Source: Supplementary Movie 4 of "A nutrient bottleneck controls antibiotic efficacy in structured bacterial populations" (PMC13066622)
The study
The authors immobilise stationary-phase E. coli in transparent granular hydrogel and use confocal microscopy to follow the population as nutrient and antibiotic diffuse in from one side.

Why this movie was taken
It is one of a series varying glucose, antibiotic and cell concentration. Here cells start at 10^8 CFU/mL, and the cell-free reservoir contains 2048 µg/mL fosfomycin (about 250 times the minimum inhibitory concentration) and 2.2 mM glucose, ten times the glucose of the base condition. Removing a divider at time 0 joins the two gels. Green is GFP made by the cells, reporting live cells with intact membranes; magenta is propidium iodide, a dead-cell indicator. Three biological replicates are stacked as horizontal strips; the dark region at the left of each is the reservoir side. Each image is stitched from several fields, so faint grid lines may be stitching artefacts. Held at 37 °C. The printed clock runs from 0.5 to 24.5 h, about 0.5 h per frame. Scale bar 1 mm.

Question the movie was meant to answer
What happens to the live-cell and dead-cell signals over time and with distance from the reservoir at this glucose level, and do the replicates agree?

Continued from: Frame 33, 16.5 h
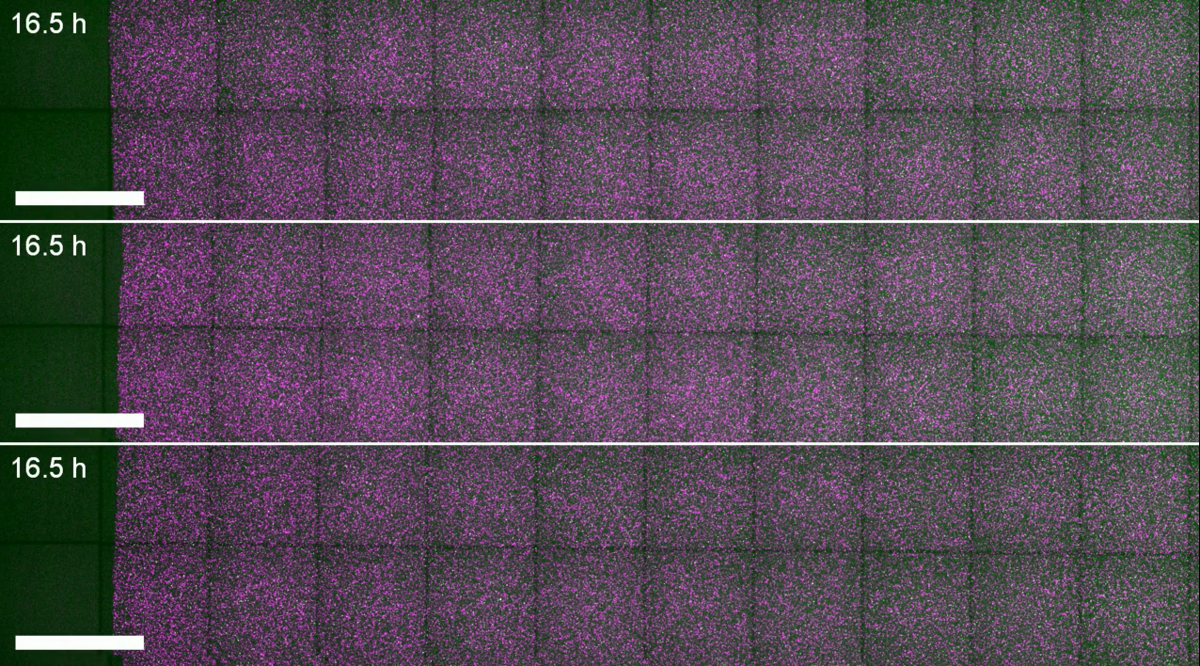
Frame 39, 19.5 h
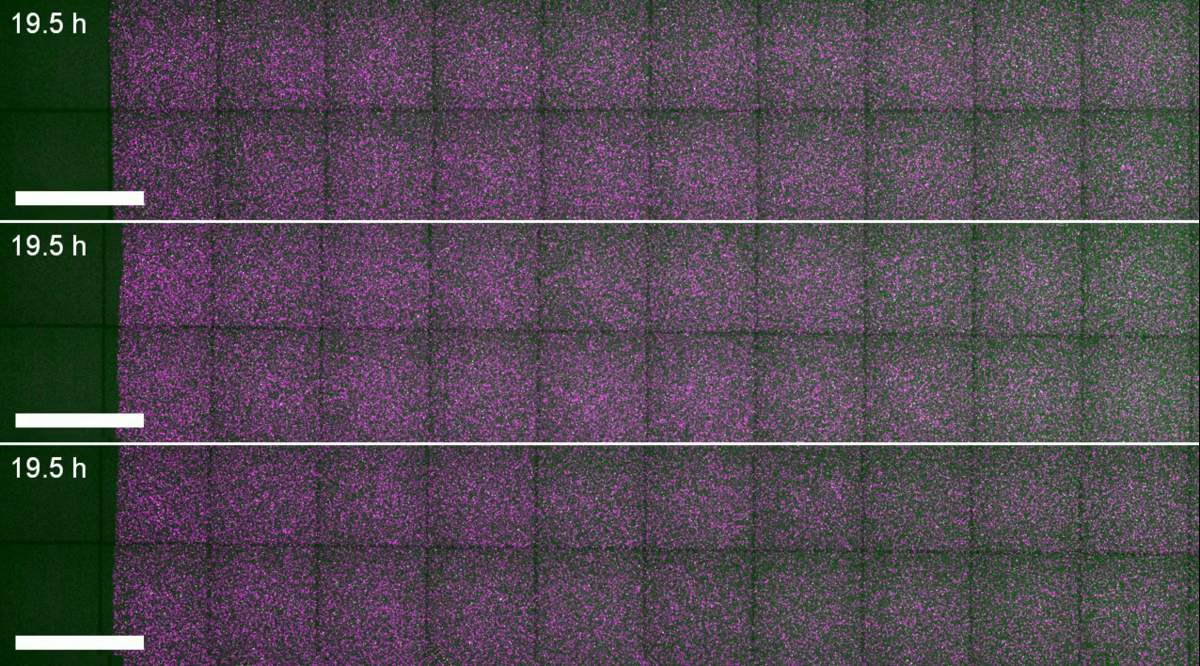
The population remains in its killed state: between 16.5 and 19.5 h, propidium iodide-positive cells dominate the whole imaged depth in all three replicates, although total staining continues its slow fade by another 3-4%. GFP between the cells still rises with distance from the reservoir, with little further change, while the specks of individual cells fade slightly at every depth. Released protein moving slowly through the gel explains this better than surviving cells.

No GFP-bright microcolonies expand, even though the cells beside the reservoir were killed more than 16 h ago. As drug spreads through the joined gels its concentration falls, but a start near 250 times the inhibitory concentration means that even a tenfold dilution would leave about 25 times, so any susceptible survivor that woke would probably still be blocked at MurA. There may also simply be too few viable cells left in view; the movie cannot separate blocked survivors from none.

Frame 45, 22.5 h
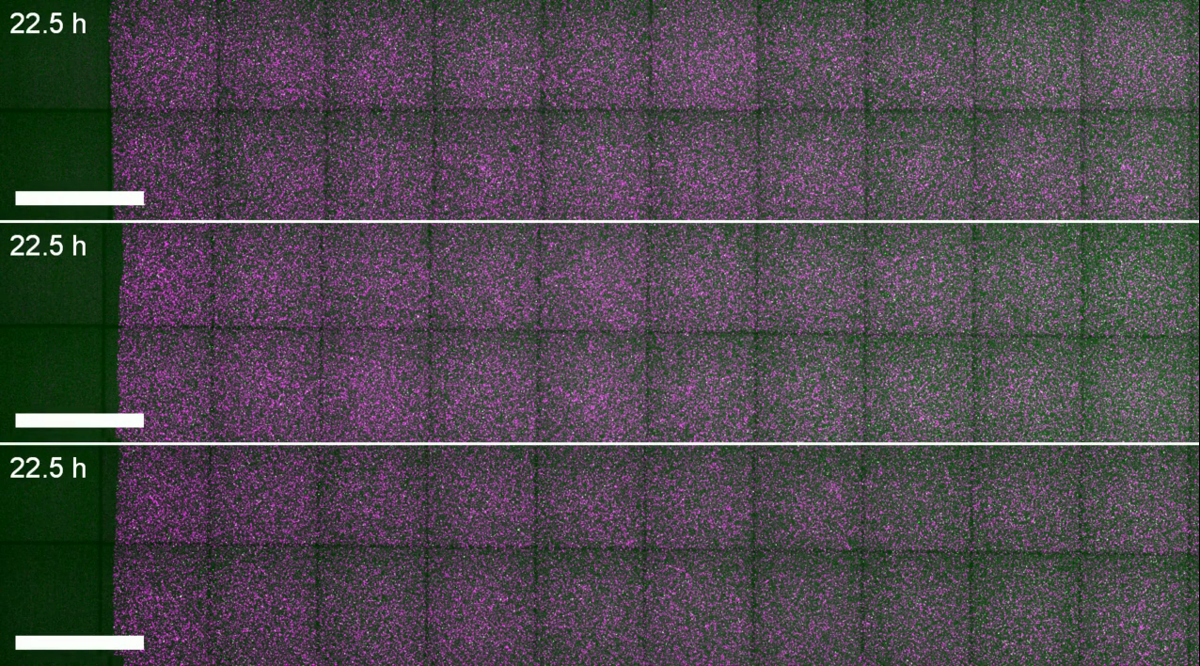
The population remains killed: between 19.5 and 22.5 h, propidium iodide-positive cells still dominate the whole imaged depth in all three replicates. Staining flickers by whole stitched fields, most noticeably in the third replicate, but beneath that it falls another 4-6% at all depths, continuing a slow fade that could be dye bleaching or gradual loss of DNA from dead cells.

Individual bright specks, including a few with strong GFP, stay in place without enlarging or gaining neighbours over these three hours. A susceptible cell growing on glucose would normally divide several times in that period, so these specks are probably dead cells retaining GFP or non-growing survivors. The signals cannot tell these apart, and only regrowth in drug-free medium would.

Diffuse GFP still rises with distance from the reservoir. The reservoir itself now carries a nearly uniform, steady haze more than twice as bright as at the start. Because this haze rose as cells died, spread outward from the boundary and does not form in the glucose-free movie, where cells stay intact, it is probably GFP released from lysed cells that has now nearly evened out.

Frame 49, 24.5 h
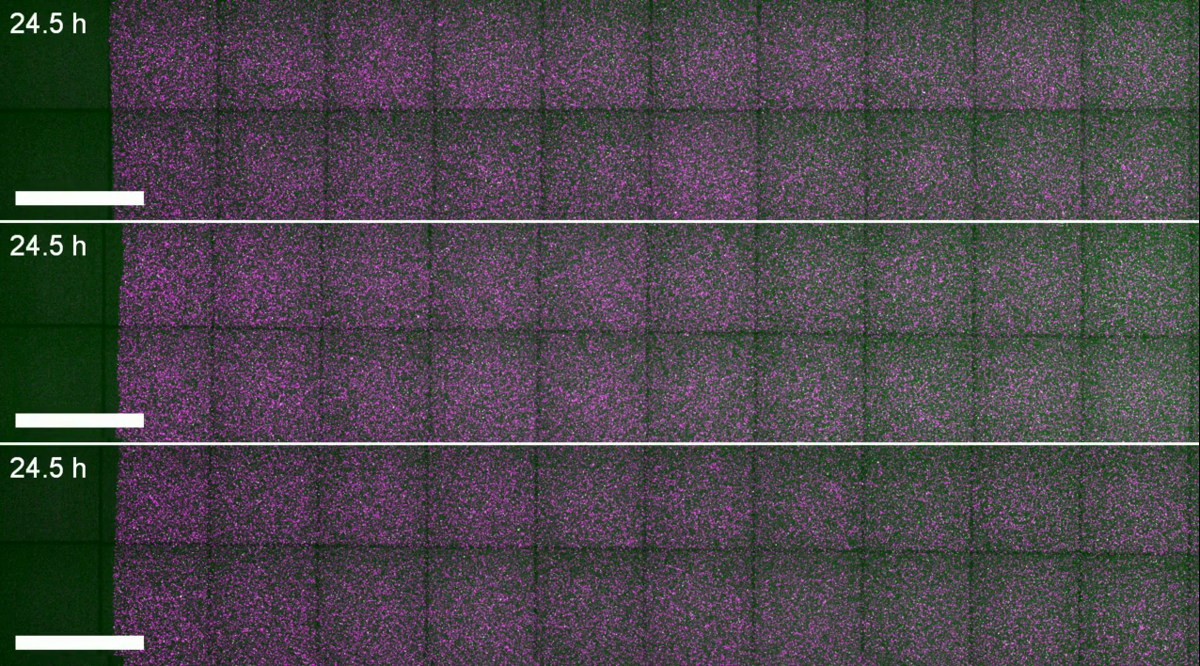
The population ends the movie in its killed state: between 22.5 and 24.5 h, propidium iodide-positive cells still dominate the whole imaged depth in all three replicates, and stained specks stay in place without forming GFP-bright microcolonies. Staining is 15-18% below its level at 10.5 h, a gradual fade at every depth. GFP still rises with depth, mostly between the cells, so the residue is probably protein released by lysis; scattered dormant survivors remain possible.

Across the movie, tenfold glucose left no visible protected zone within 8.5 mm, and the replicates agreed to about an hour. Killing came in two phases: cells out to about 5 mm began to fail between 1.7 and 3 h, almost together, and a front then crossed the rest at a steady 0.6-0.8 mm/h. A single diffusion law from time zero does not describe both.

The companion movies point to glucose as the pacemaker. With the same drug and no glucose, almost no cells stain in 24.5 h; with ten times less glucose the front has reached only about 2-3 mm at 6 h, against 7 mm here. Cutting fosfomycin 32-fold at this glucose does not slow the front.

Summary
Stationary-phase E. coli held in the gel meet glucose and fosfomycin diffusing from one side. Glucose probably wakes them and restarts wall synthesis, making them vulnerable to fosfomycin's block of MurA; turgor then ruptures the weakened envelope and propidium iodide enters. Through 1.5 h nearly all cells stay intact, but a zone of brighter GFP spreads from about 4 to nearly 6 mm in the first two replicates, less clearly in the third. Cells next to the reservoir begin taking up dye by 2.0 h, and staining sweeps to about 5 mm by 3.0 h. A slower front then moves inward at 0.6-0.8 mm/h, reaching 5.3-5.9 mm at 4.0 h, 7 mm at 6.0 h and 7.7-8.2 mm at 7.5 h, while intact cells ahead of it brighten to about one and a half times their starting GFP. The last mostly intact cells in view are lost between about 8.5 and 10 h. Behind the front, cells lose GFP, and a haze of probably released GFP fills the gel and reservoir. To 24.5 h, stained cells stay in place, their stain fading by 15-18%, and no GFP-bright regrowth appears.

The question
The movie answers this clearly for the 8.5 mm imaged. The live-cell signal gives way to the dead-cell signal progressively from the reservoir inward, until no protected zone remains. The 0.5 h frame shows the intact start, 4.0 and 7.5 h the moving front, and 16.5 and 24.5 h the lasting killed state. The replicates agree in sequence and outcome: front depths differ by about half a millimetre (second shallowest, third deepest) and completion by about an hour. On cause, the companion movies help: the same drug without glucose stains almost no cells in 24.5 h, ten times less glucose brings the front only to about 2-3 mm at 6 h, and 32-fold less fosfomycin at this glucose does not slow it. Glucose supply therefore probably sets the pace. The answer is partial on survival, because residual GFP cannot separate dormant survivors from dead cells.

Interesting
1. Intact cells brighten in GFP before dying, by about 40-60% ahead of the later front in all three replicates, and a fainter brightening moves inward within the first hour and a half. The glucose-free movie shows no such moving band, so I am fairly confident glucose causes it; new synthesis, cytoplasmic pH or oxygen-dependent maturation could each contribute. Glucose without fosfomycin, with and without a translation inhibitor, would test this.

2. The lasting rise of GFP with depth lies mostly between the cells, while cell-scale contrast is similarly low everywhere, and the reservoir haze rises as cells die. Lysed cells probably release GFP that drains slowly toward the reservoir. Out-of-focus cells add to the diffuse signal, so single-cell imaging at high magnification, and drug-free regrowth of gel slices for survivors, would test this.

3. Killing has two phases: a nearly synchronous sweep through 5 mm, then a steady slower front. The delay from first brightening to first dye entry grows from about 2 h at 5 mm to 2.5-3 h at 6.4 mm, as if cells receiving less glucose recover, and so become vulnerable, more slowly. Glucose consumption by awakened cells could add to it. I hold this moderately, because half-hour sampling and stitched fields blur the times. Single-cell lag measurements at controlled glucose would test it.

4. With the same glucose but 64 or 16 µg/mL fosfomycin, bright microcolonies regrow inside the killed zone, whereas none appear here. The high dose probably prevents regrowth, whether by killing the survivors or blocking them; drug-free plating would decide.

